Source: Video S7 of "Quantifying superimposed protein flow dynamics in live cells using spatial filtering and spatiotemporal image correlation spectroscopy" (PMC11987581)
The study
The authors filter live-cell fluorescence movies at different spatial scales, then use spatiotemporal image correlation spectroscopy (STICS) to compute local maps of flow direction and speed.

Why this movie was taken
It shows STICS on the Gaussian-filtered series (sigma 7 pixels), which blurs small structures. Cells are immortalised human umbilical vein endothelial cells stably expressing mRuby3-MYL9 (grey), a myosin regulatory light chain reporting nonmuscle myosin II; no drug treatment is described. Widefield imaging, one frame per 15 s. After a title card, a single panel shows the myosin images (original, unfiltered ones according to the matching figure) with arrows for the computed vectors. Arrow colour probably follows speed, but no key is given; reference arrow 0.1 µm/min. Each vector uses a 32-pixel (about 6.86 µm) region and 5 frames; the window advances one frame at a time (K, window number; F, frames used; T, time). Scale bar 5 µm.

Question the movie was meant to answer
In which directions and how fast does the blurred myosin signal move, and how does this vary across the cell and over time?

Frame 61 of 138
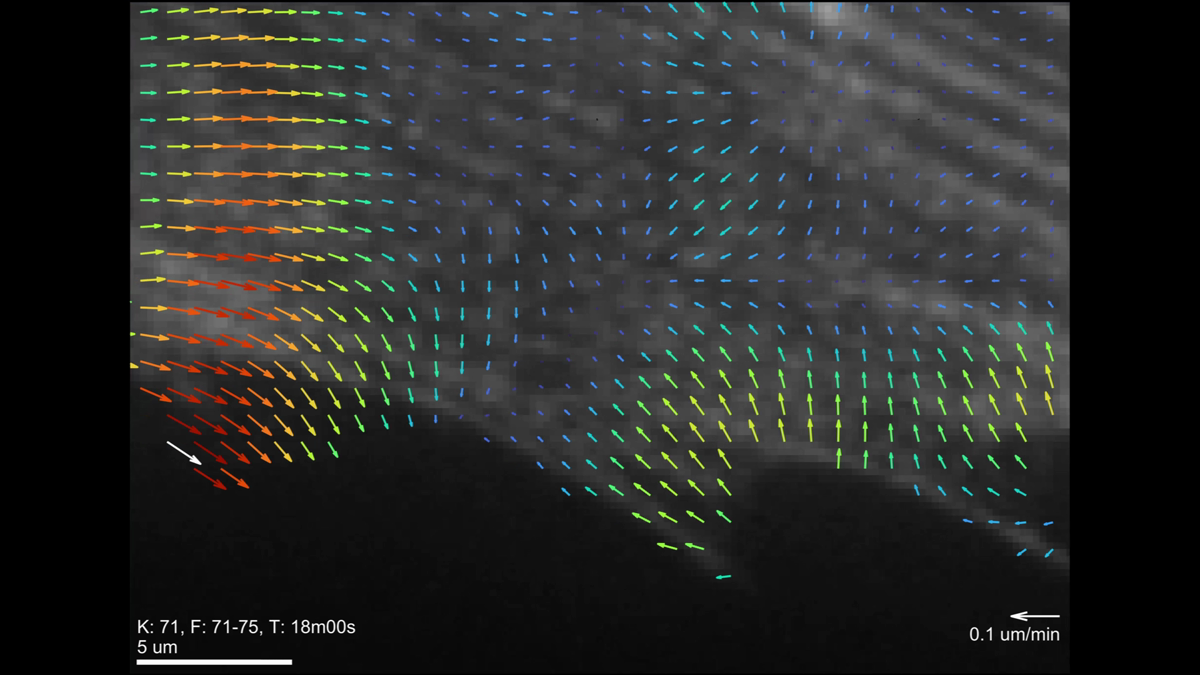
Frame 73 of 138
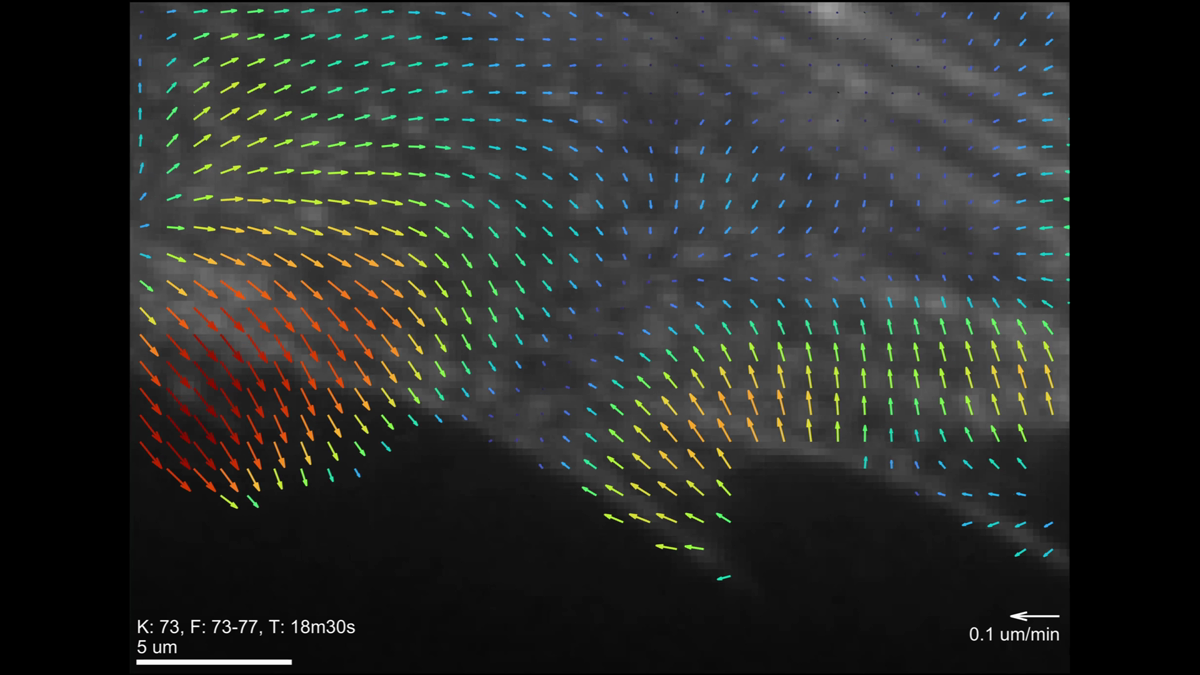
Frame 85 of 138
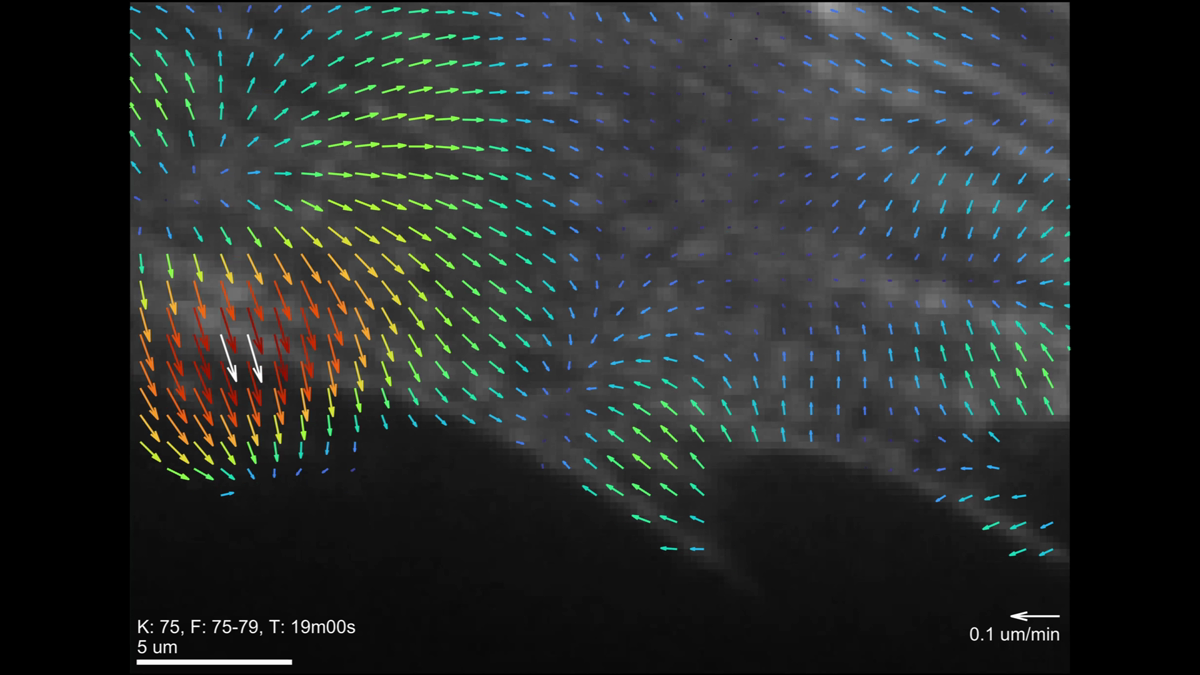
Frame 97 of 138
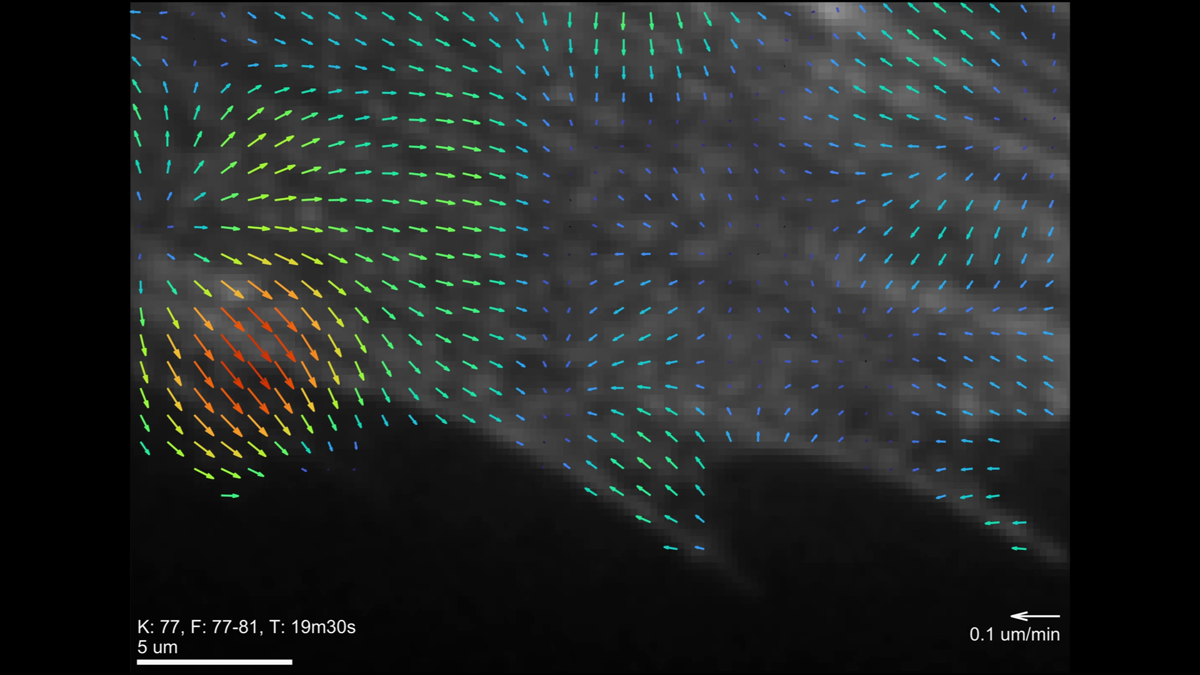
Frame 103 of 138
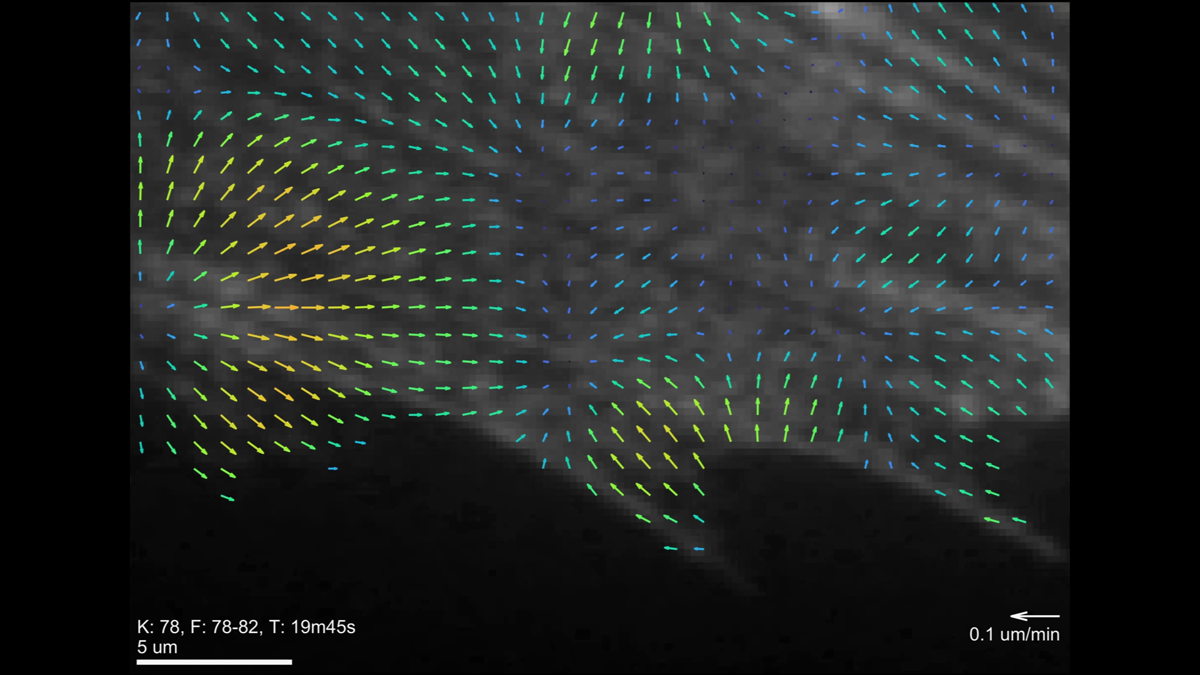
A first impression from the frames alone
Blurred flow follows the lobe's growth, stall and withdrawal rather than visible myosin motion. Frames: flank vectors turn from edgeward at up to about 0.1 µm/min (61-97), to parallel with the margin (103), to inward (109-121), in step with the lobe. Bright spots of the patch move only about 0.1-0.2 µm per interval, mostly along the margin and slightly inward, with no matching reversal. Inference: signal appearing in or leaving the lobe, while the patch fades, shifts the blurred brightness distribution and is read as transport. If general, the blurred component of myosin flow is partly a report of edge protrusion and retraction.

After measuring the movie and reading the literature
Myosin flow arrows follow fading brightness, not lobe
In one cell, the arrows near the edge turn from outward to inward as a small lobe grows and withdraws, but erasing the lobe from the images barely changes them: they follow how myosin brightness drifts and fades behind the edge, and closely match the drift of the brightness centre inside each analysis box.

Untested first: this is one cell, one lobe and one reversal, in 8-bit display images. The authors' code, raw data, a volume or focus marker and single-cluster tracking were not available, so the cellular cause stays open.

On the left flank a dim lobe pushes out, stalls and withdraws beside a myosin-bright patch. The first reader saw the blurred-flow arrows turn outward, along, then inward in step with the lobe, and proposed that the lobe and the fading patch drive them.

The turn is real: outward by up to 39 nm/min through window 77, mostly along the margin at 78, inward by up to 29 nm/min afterwards. Lobe area peaks at window 75 and signal at 77.

The clean series in another movie let me recompute the arrows, matching the printed ones in 16 of 16 windows (median cosine 0.99; time-shifted controls about 0.6 or lower). Holding lobe pixels at pre-lobe values left direction (cosine 0.999), 90% of size and the turn. The lobe alone gives 12%, the patch alone 71%. So the lobe is not the main cause.

Some results limit this. Freezing the patch leaves 30% and a weak turn, so neighbouring cell regions contribute. In the row nearest the edge the lobe gives about a quarter overall, and alone nearly all the late inward component. A stationary fade gives weak arrows and no reversal. What fits is the order: the bright zone moves right, and the near-edge band fades later than the deeper band.

Arrow directions match the drift of the brightness centre in each box (16 of 16 windows), more loosely in the unfiltered movie of the same cell (17 of 17, 0.89-0.97). Speeds match less well. Added background shrinks arrows to 42% without turning them, and a rigid 200 nm/min shift along the margin reads as 3. Omitted mean subtraction is the likely reason, an inference.

Myosin texture moves about 0.03 µm per interval, less than estimated. Along the margin it opposes the arrows at windows 73-80, but it reverses weakly across the margin and correlates with them in time (0.53-0.76), so "no matching reversal" is too strong. Motion of that size should contribute only a minor part (inference).

The source already says these vectors follow intensity propagation, not puncta; it does not discuss the edge event. The same laboratory reports protrusion-retraction cycles with delayed myosin accumulation, so patch and lobe may be linked biologically; one event cannot show it.

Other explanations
1. Lobe growth and withdrawal drive the arrows (first reader). For: matching timing, and a large share of the inward component in the edge row late on. Against: erasing the lobe keeps 90% of the vectors and the turn, 99-100% in the two deepest rows. As main cause 0.05; as contributor 0.95.

2. Real myosin transport reverses. For: weak texture reversal at about the same windows, correlation 0.61-0.76 normal and 0.53-0.69 along the margin. Against: opposite sign along the margin at K73-80; spatial agreement poor (median cosine 0.28-0.35, 59-60% positive); real texture under a frozen envelope gives 15%, though in a similar direction (cosine 0.91); rigid motion at the measured speed would give only a few nm/min along the margin. As main cause 0.04. Exchange of diffuse myosin between filaments is not excluded by imaging.

3. Drift, registration, focus or cell height. For: common texture jitter of up to about 200 nm/min; widefield brightness includes thickness. Against: the change is local (patch falls while the neighbouring region rises from 83 to 123). 0.1 as contributor; not tested with a marker.

4. Bleaching or display scaling. Against: regions change in opposite directions, and a constant offset does not turn the arrows. 0.02 for direction; speeds are affected.

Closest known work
Nearest: PMC11987581 (opened), the same movie. It already separates intensity propagation from puncta displacement. Left as new: the lobe-erasing test, and the match of arrows to box-centroid drift with background-dependent speed.

PMC5062568 (opened): podosome time-window STICS; "flow" is defined as directionality of fluorescent features, not the actin polymerization flow rate, and a Fourier immobile filter is applied first. Same caution, different system, with a filter that seems absent here.

PMC11378911 (opened): same cell line and laboratory; protrusion-retraction cycles, Rho rising before retraction, myosin II accumulating with a delay, propagating Rho and retraction waves. Biological context; no STICS in the passages read.

PMC4567080 (abstract only): optical flow with source terms, the general problem of brightness change read as motion.

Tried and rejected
Mean-subtracted circular correlation and within-window immobile removal did not reproduce the arrows (median cosines about -0.3 to 0.8); a scan of variants identified zero-padding without mean subtraction. That scan chose the method on 6 windows; the other 10 then agreed equally well. One large texture window per region was too jittery, so block matching with a rest-of-cell reference was used. A stationary fading patch gives no reversal, so a fade alone is insufficient: its order in space matters. One tracking script failed on a library argument and was rerun.

